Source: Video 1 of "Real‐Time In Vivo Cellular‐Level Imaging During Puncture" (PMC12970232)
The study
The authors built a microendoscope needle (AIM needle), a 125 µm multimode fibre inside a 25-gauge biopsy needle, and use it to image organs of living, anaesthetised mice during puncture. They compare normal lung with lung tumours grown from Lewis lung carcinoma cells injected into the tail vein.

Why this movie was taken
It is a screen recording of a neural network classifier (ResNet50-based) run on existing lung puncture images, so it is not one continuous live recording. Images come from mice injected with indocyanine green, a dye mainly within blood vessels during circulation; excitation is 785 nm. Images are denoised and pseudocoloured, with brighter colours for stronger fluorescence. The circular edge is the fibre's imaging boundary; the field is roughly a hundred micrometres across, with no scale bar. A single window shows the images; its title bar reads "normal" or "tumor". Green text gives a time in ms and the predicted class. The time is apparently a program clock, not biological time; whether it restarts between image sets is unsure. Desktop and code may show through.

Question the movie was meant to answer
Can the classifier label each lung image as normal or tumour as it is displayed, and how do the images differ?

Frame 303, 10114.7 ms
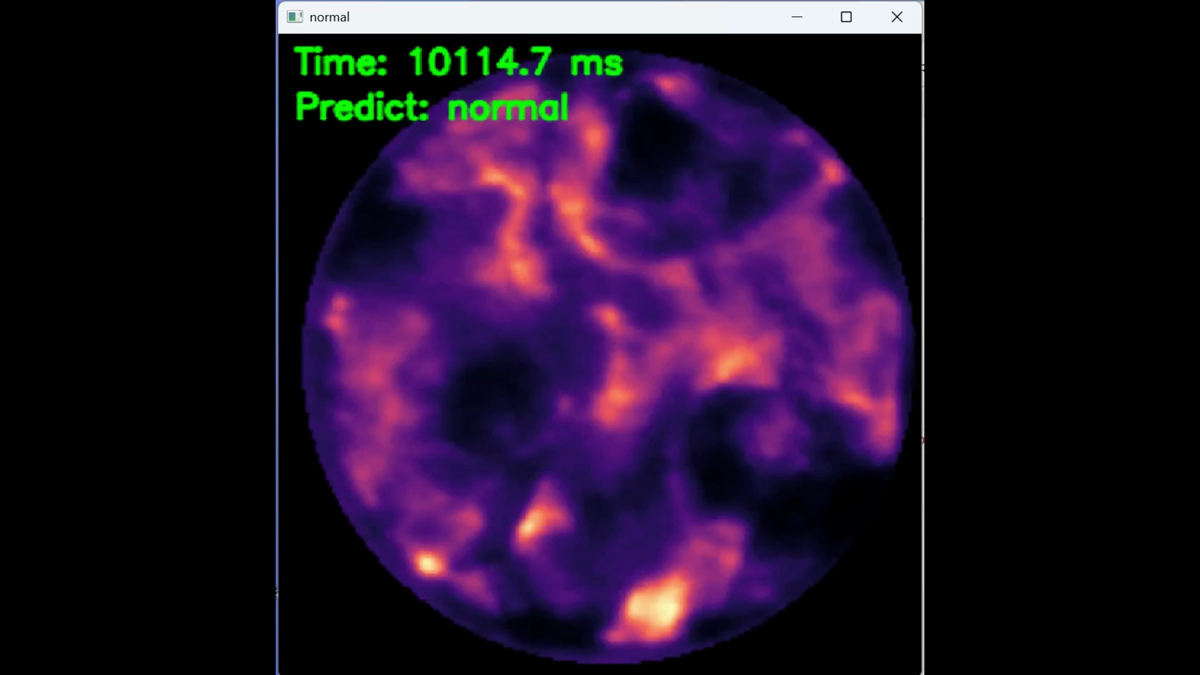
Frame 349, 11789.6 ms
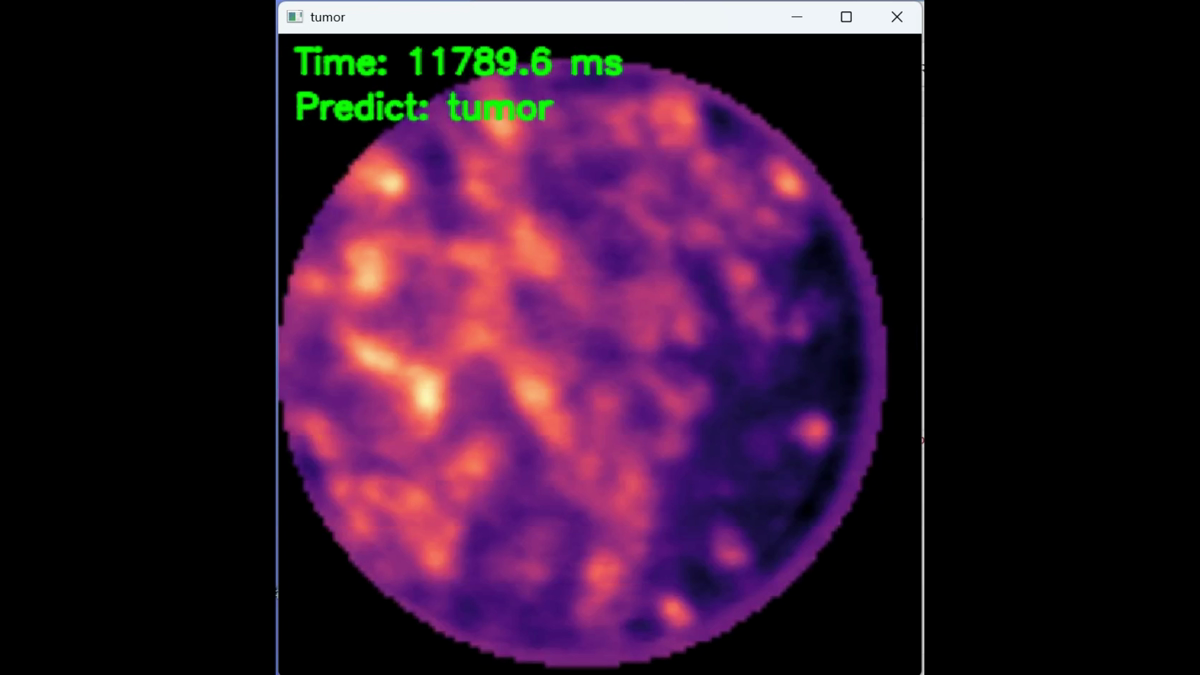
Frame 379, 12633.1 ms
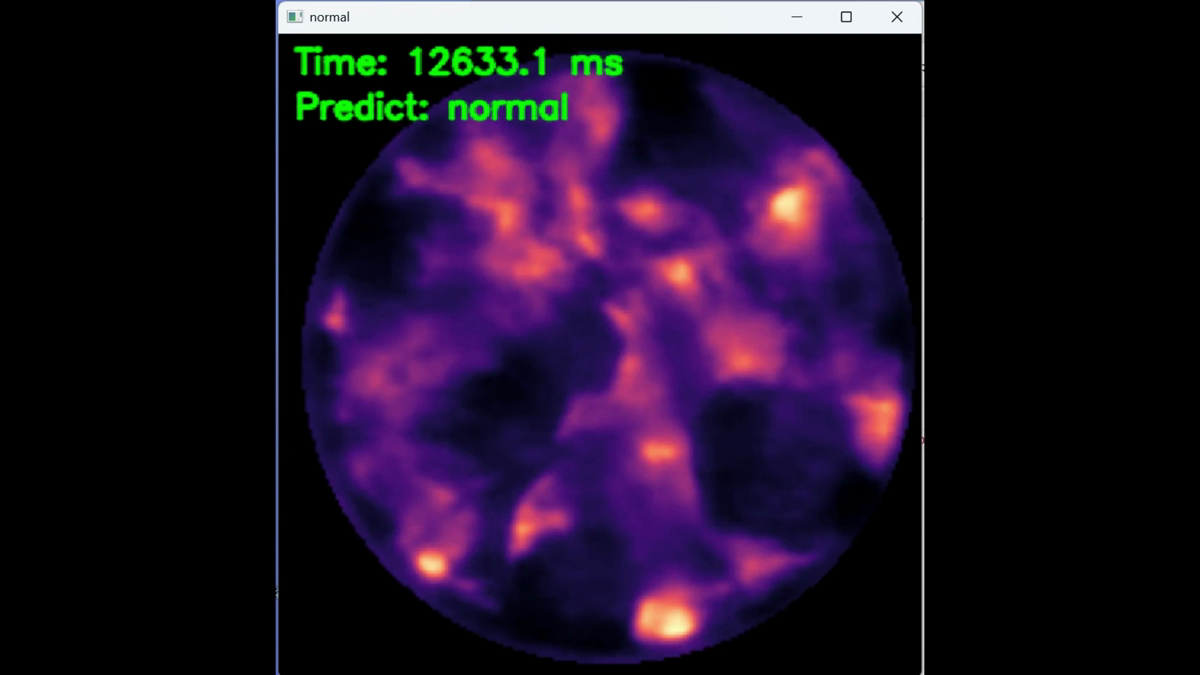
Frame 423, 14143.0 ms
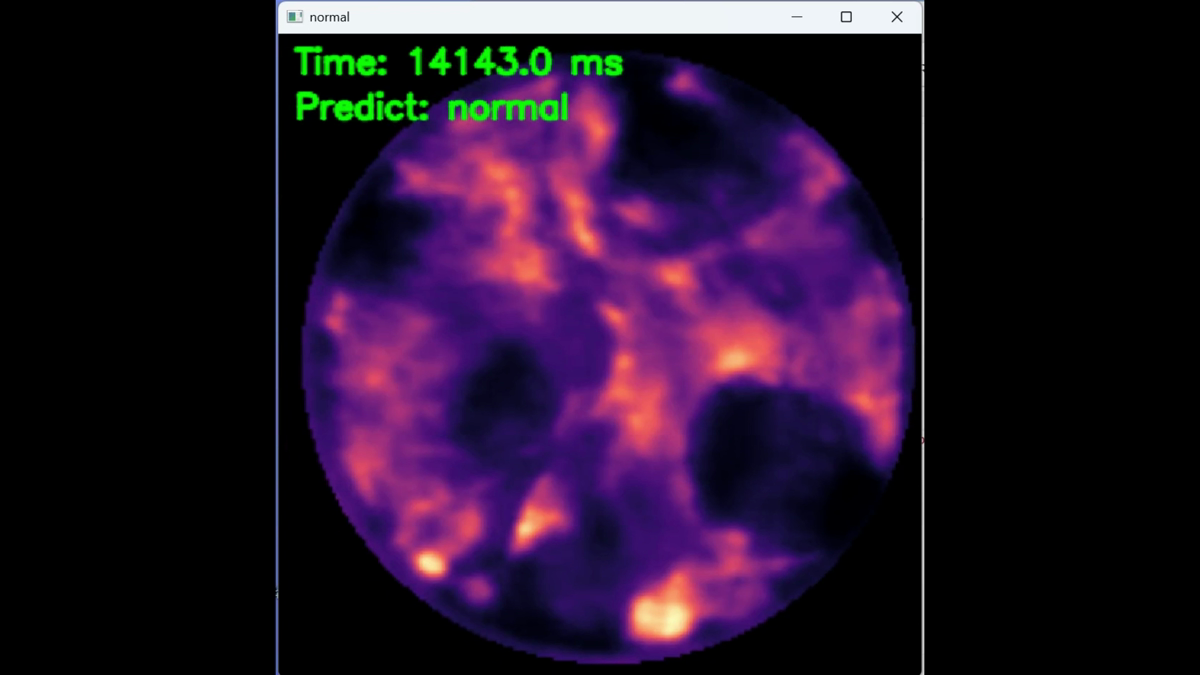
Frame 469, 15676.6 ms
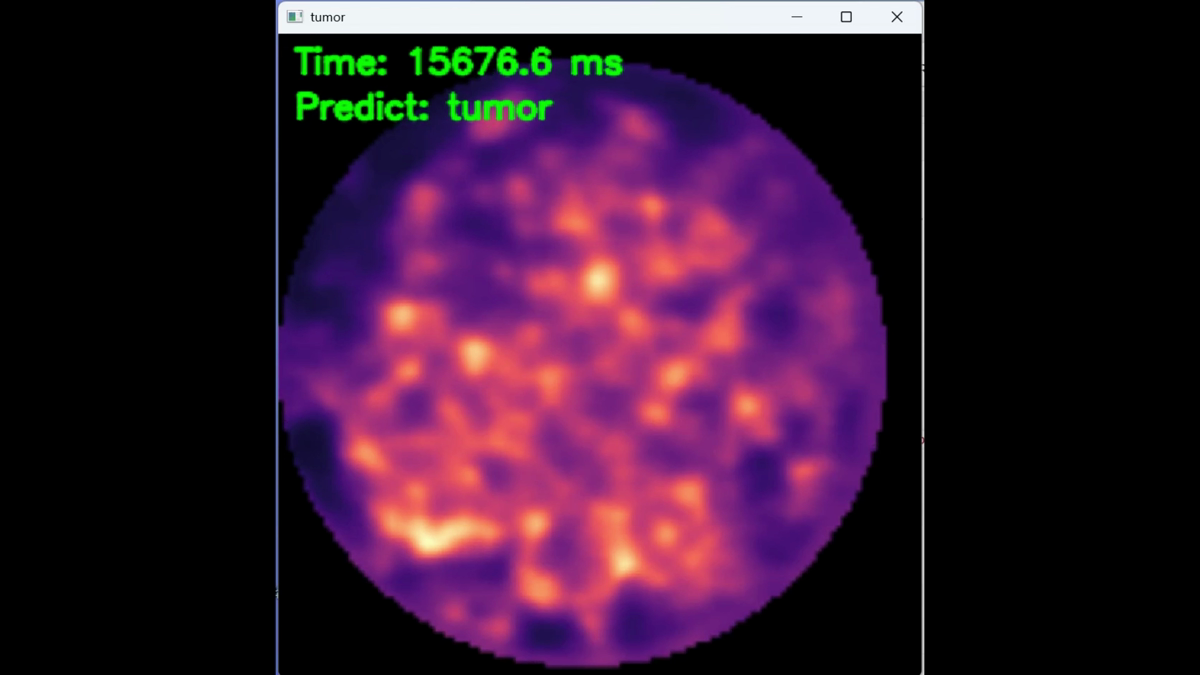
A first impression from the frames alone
Dye appears either spread through septal sheets or concentrated at wall junctions in the same site. Seen: in frame 379 the winding segments and mottled sheets are dim, two airspaces are dark and wide, and compact patches at wall junctions are bright. In frames 303, 423 and 579 the sheets and winding segments are filled and some of those patches vanish, while the wedge and thick marginal patch persist. Established: inflation can flatten septal capillaries while corner vessels stay open. Inference: these may be two perfusion states of one microvascular unit, switching with breath or needle pressure. Opposite local changes exclude a single brightness rescaling, but not a change of focus.

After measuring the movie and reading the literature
Lung dye pattern shift: likely depth, not blood-flow switching
Four still pictures of one spot in a normal mouse lung really do differ in which walls glow, but only about a fifth of the area changes, in a graded way, and another site in the same movie changes at least as much, so a shifted tissue plane is the likelier cause; blood rerouting cannot be tested here.

What cannot be tested comes first. These pictures carry no acquisition time, depth, airway pressure or endothelial label, so perfusion and focal plane cannot be separated. The cause below is inferred.

What is seen: the frames the reader listed are four stills of one alveolar cluster in normal lung, shown by a script that pages through a folder every 500 ms. They are the same site: the extremes correlate at 0.83 after registration, against 0.55 or less in 7 of 7 control pairs. The difference far exceeds within-still noise, 24 against about 0.5 grey levels. It is local: 38 of 207 tiles change, 20 brighter and 18 dimmer. Both measured sheets dim and all three measured junction patches brighten, while wedge and marginal patch persist. Neither of the two measured winding regions dims. The observation is therefore partly confirmed.

The two-state reading does not hold well. Still 411, which the reader put in the filled group, lies between: the upper-right sheet is already dim, the left sheet still full, one patch partial and another absent. How coordinated the changes are depends on the starting still. From 303 they are spread (7 early, 15 midway, 16 late); from 577, 21 of 35 lie midway. I therefore claim a graded series, not independent regions. Uniform inflation is not seen (landmark spacing 1.03, SD 0.08).

At another normal site, 62 of 207 tiles change. Two stills match by eye Fig 6C panels printed at 1 and 1.3 mm. This comparison is imperfect. Those two stills do not register directly (0.28) and are joined only through intermediates without printed depth (0.82, 0.73, 0.91). That chain also drifts sideways, whereas the winding site does not. Still, the needle advances in steps and selects its focal plane automatically, so a shifted plane is the simplest account, about 65%. Local deformation is next, about 22%. Redistribution of blood has about 10%: gain and loss do progress at a similar pace, which it would predict.

The paper prints this site, apparently rotated, as typical alveoli in Fig 3B, and does not discuss a sheet-to-corner shift. All nine figures were viewed; the images of Supplementary Fig 3A could not be opened. The nearest paper opened, PMC8320900, infers diversion from septal to corner vessels under hypoxia in rabbits, so the proposed physiology is known in kind. PMC7145899 warns about two-dimensional views of alveoli. The only other movie is colon. What remains is one site in one movie, with an ordinary explanation more likely than a new one.

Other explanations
1. Tissue deformation by breath or needle push, without perfusion change: about 22%, may act together with depth. For: wedge -4 px and central wall +6 px in x, lower-right dark area 4647 to 5189 px, no net image shift. Against: landmark spacing 303 to 365 averages 1.03 with SD 0.08 (21 of 21 landmark pairs usable), and the upper-right dark area falls from 2925 to 2229 px, so uniform inflation is not seen; dark areas depend on threshold, and the left airspace area is erratic (2660 px in 411, 4461 and 5011 in 303 and 365).
2. Real shift of blood from septal sheets to corner vessels: about 10%. For: 2 of 2 sheets dim, 3 of 3 patches brighten, gain and loss progress at similar pace (medians 0.34 and 0.37 from 303; 0.51 and 0.47 from 577). Against: 0 of 2 winding regions dim; a graded intermediate rather than two states; 18 losing tiles are not confined to sheets. No pressure, time or endothelial reference. Two-state switching by breath or needle pressure is a narrower claim and less likely still.
3. Display scaling or TS-DENet processing alone: about 3%. Opposite changes far exceed within-still noise; processing could exaggerate patches, and raw images are unavailable.

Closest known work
Nearest opened: PMC8320900, rabbit pleural-window imaging with modelling under hypoxia; flow is inferred to divert from septal network to corner vessels. Same: septal versus corner contrast. Differs: timed, hypoxic, subpleural, and septal vessels not directly seen. PMC7145899 (opened), review of lung intravital microscopy: alveolar perfusion and recruitment, and the limit of two-dimensional views. PMC3966245 (abstract only): alveolar expansion at stepped pressure, no dye. PMC11266057 (abstract only): mouse lung at controlled air pressures, mechanics. Capillary flattening with open corner vessels under inflation is established knowledge, not opened. Left as new: only an unexplained image difference at one site; no established biology.

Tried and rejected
Single brightness rescaling: rejected (opposite local changes). Simple blur: rejected (equal sharpness, new bright patches). Uniform inflation: not seen. Linear blend of 303 and 365 to give 411: R2 0.845 against 0.746 for 303 alone; not decisive, since blending fits fairly well. My earlier claim of region-by-region independence: withdrawn, because it depends on the starting still. Direct match of stills 211 and 165: failed (0.28). Control 303-425 reached 0.55 after registration, the highest, and may be a related site. Eight searches found no report of this comparison in a needle-imaged lung.

